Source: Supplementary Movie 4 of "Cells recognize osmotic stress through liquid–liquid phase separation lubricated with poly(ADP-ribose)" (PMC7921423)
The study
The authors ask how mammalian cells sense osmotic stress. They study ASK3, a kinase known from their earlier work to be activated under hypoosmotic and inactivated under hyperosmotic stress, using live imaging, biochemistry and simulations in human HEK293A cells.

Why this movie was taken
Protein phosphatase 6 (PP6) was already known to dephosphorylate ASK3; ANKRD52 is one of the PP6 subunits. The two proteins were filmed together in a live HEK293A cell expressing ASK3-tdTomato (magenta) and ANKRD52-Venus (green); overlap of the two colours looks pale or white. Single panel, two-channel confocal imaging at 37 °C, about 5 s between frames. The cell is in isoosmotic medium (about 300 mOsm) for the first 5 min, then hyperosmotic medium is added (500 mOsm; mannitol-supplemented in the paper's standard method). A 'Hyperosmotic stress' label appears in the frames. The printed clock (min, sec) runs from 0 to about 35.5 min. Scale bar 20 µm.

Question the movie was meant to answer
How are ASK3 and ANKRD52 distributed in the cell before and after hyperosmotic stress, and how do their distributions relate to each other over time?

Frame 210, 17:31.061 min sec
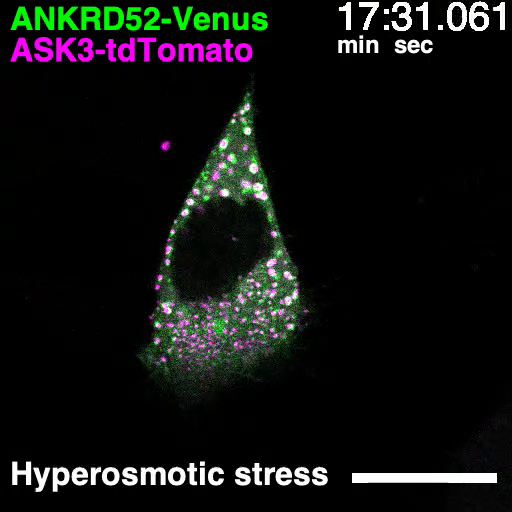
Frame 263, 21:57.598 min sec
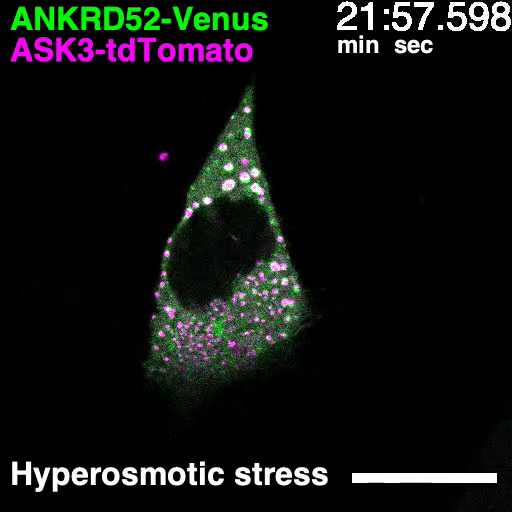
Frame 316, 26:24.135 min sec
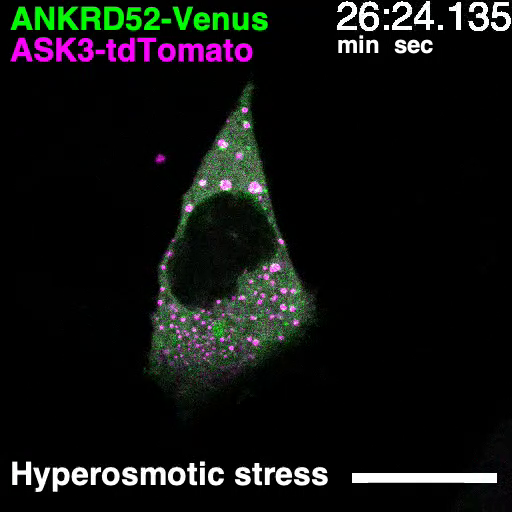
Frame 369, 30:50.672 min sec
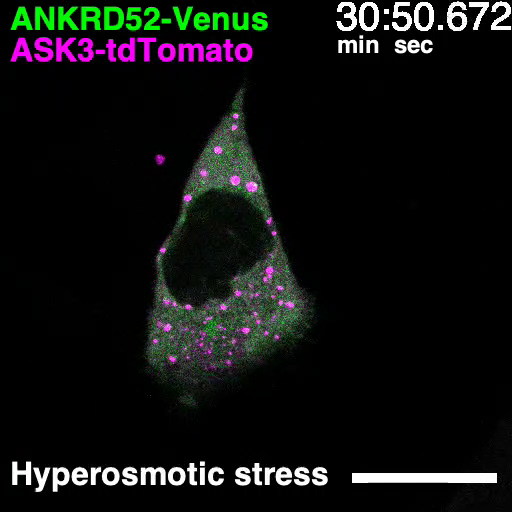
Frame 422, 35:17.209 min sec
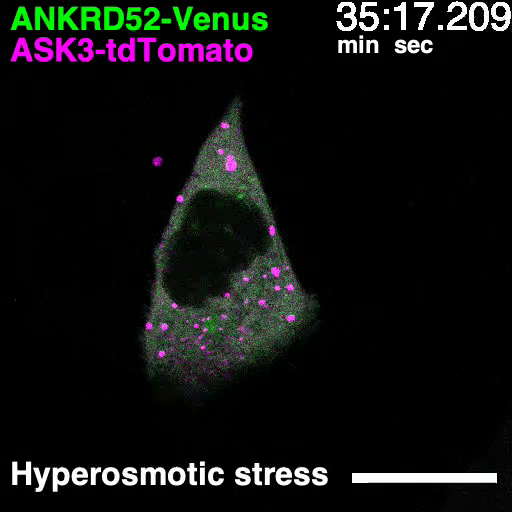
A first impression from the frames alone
ANKRD52 leaves ASK3 condensates while ASK3 stays condensed. The large bodies go from nearly white at 13-17 min to almost pure tdTomato by about 31 min, while a clear Venus signal remains in the cytosol. The notes' measurements give Venus falling by about a fifth in condensates and rising by about a tenth in cytosol from 17:31 to 26:24. Uniform bleaching cannot produce opposite changes. The phosphatase subunit is therefore a transient client whose partitioning is regulated or depends on crowding, and is not a fixed partner. Possible causes are loss of a binding state after ASK3 is dephosphorylated, a crowding level that no longer supports ANKRD52 entry, or exclusion by a maturing ASK3 phase. FRET from Venus to densely packed tdTomato could dim Venus inside bodies, but it would have to increase with time and does not by itself explain the rising cytosolic signal.

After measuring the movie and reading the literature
PP6 subunit disperses before ASK3 droplets do
In one cell kept under hyperosmotic stress, the phosphatase subunit ANKRD52 gathers at ASK3 droplets for about 15 minutes and then mostly disperses, while a shrinking set of ASK3 droplets is still present.

Not tested: the cause. This is one cell, without volume, phosphorylation or binding measurements, and no other movie shows ANKRD52.

ASK3 and ANKRD52 both condense within about two minutes of hyperosmotic stress. The finding says the phosphatase subunit later leaves while the kinase stays. The departure is real here. Venus exceeds 1.3 times local cytosol in 72 of 78 ASK3 bodies at 13 min, 28 of 49 at 26 min and 3 of 20 at 35 min. At 31 min 15 of 32 still pass, or 6 of 32 after an assumed bleed-through correction, so the first reader's 31 min is early. Single-channel views show the change. The reader's figures are reproduced, though the cytosolic rise depends on region.

The order is the strongest addition. With each channel segmented on itself, ANKRD52 falls to half at 23.4-24.6 min and ASK3 at 28.4-31.8 min in all six settings. Against this, an ASK3-masked measure gives closer half-times, 24.4 and 25.9 min, and one setting ends with equal residues.

Artefacts are poor main causes. Local ratios cancel uniform bleaching. At matched unsaturated red, Venus falls from 177 to 79, so increasing FRET is unlikely to dominate, though it may dim cores. Clipping distorts early levels, but the order holds at three clip levels.

Two parts of the interpretation need narrowing. ASK3 is also dissolving: its bright area falls 70% and its cytosolic level rises by half, as in Movie 2 and Supplementary Fig. 1b. And ANKRD52 is not clearly a client: its outline is wider than ASK3's and often a late rim, and the paper shows adjoining condensates.

The preferred account, inferred, is that adaptation weakens both phases and ANKRD52's goes first. Flat cell area gives it no support, and ANKRD52's early half-rise does not fit a simply weaker phase. Release after dephosphorylation is less likely, since the paper dates dephosphorylation to a few minutes. Exclusion by an ageing ASK3 phase fits poorly with less-liquid ASK3 merging with ANKRD52. Neither is excluded.

The paper's ANKRD52 panels stop at 12-15 min of stress. Text and review passages read do not mention the dispersal, and searches found no report. What remains new is the timing: the proposed kinase-phosphatase contact may be temporary. Next tests are more cells, a fluorophore swap, volume and ASK3 phosphorylation.

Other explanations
1. Regulated release, e.g. lost binding after ASK3 dephosphorylation. For: ANKRD52 recognises substrate. Against: the paper puts dephosphorylation within a few minutes of stress, but 55/64 bodies are still enriched at about 21.5 min, 16 min into stress. No phosphorylation data in this cell. About 0.2.
2. Exclusion by a maturing ASK3 phase. For: dim Venus cores and 11/20 bodies below cytosol after bleed correction at f420. Against: ASK3 is dissolving, and the paper's less-liquid ASK3 (PBM4, FK866) merges with ANKRD52 instead. No FRAP here. About 0.15.
3. FRET to tdTomato. Could deepen dim cores. Against as main cause: at equal unsaturated red (160-200) Venus falls 177->79 (part of this follows the cytosolic and whole-cell decline), and Venus-vs-red slope in unsaturated pixels falls 0.61->0.26. Acceptor bleaching not possible here. About 0.08.
4. Bleaching, focus or display scaling. Whole-cell Venus falls and clipping distorts early values. Against: local ratios cancel uniform loss, ASK3 bodies stay sharp, and the order holds at 3 clip levels. About 0.07.

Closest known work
Nearest: PMC7921423 (source, opened). Same: same cell type, proteins and stress; ASK3 condensates fade over tens of minutes; ANKRD52 shares their boundary. Left as new: ANKRD52 dispersing before ASK3, after about 20 min.
PMC8100535 (opened): DGK-eta colocalises almost completely with ASK3 puncta after osmotic shock; no ANKRD52 and no partner loss in passages read.
PMC12446641 (opened): later ASK3 work; PP6-ASK3 only as background in passages read.
PMC7948973 (opened): review of reversible hyperosmotic condensation driven by crowding; no ordered loss of a phosphatase in passages read.
PMC7918469 (not opened, abstract only): simulations of layered condensates set by valency and affinity.
PMC11777248 (not opened, abstract only): plant SnRK2 condensates disrupting phosphatase inhibition.

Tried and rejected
- ANKRD52-only puncta as an acceptor-free test: too few (1-12); the lower threshold counted late noise, as upper green peaks stayed near 40 with none visible. At the stricter threshold, false peaks before stress were 0 green, 3-4 red.
- Claim that ANKRD52 is the later phase to form: mixed evidence (a check slightly later, a check earlier half-rise), dropped.
- Mass balance of body loss against cytosol gain: clipping and whole-cell decline prevent it.
- Cytosolic Venus rise as proof against bleaching: region-dependent, so local ratios used.
- Size order of loss: large bodies start higher (rho about 0.3-0.4), both sizes end alike.
- Cell area as a volume readout: flat.
- A check returned no output; the same tests were rerun with a faster background in a check.

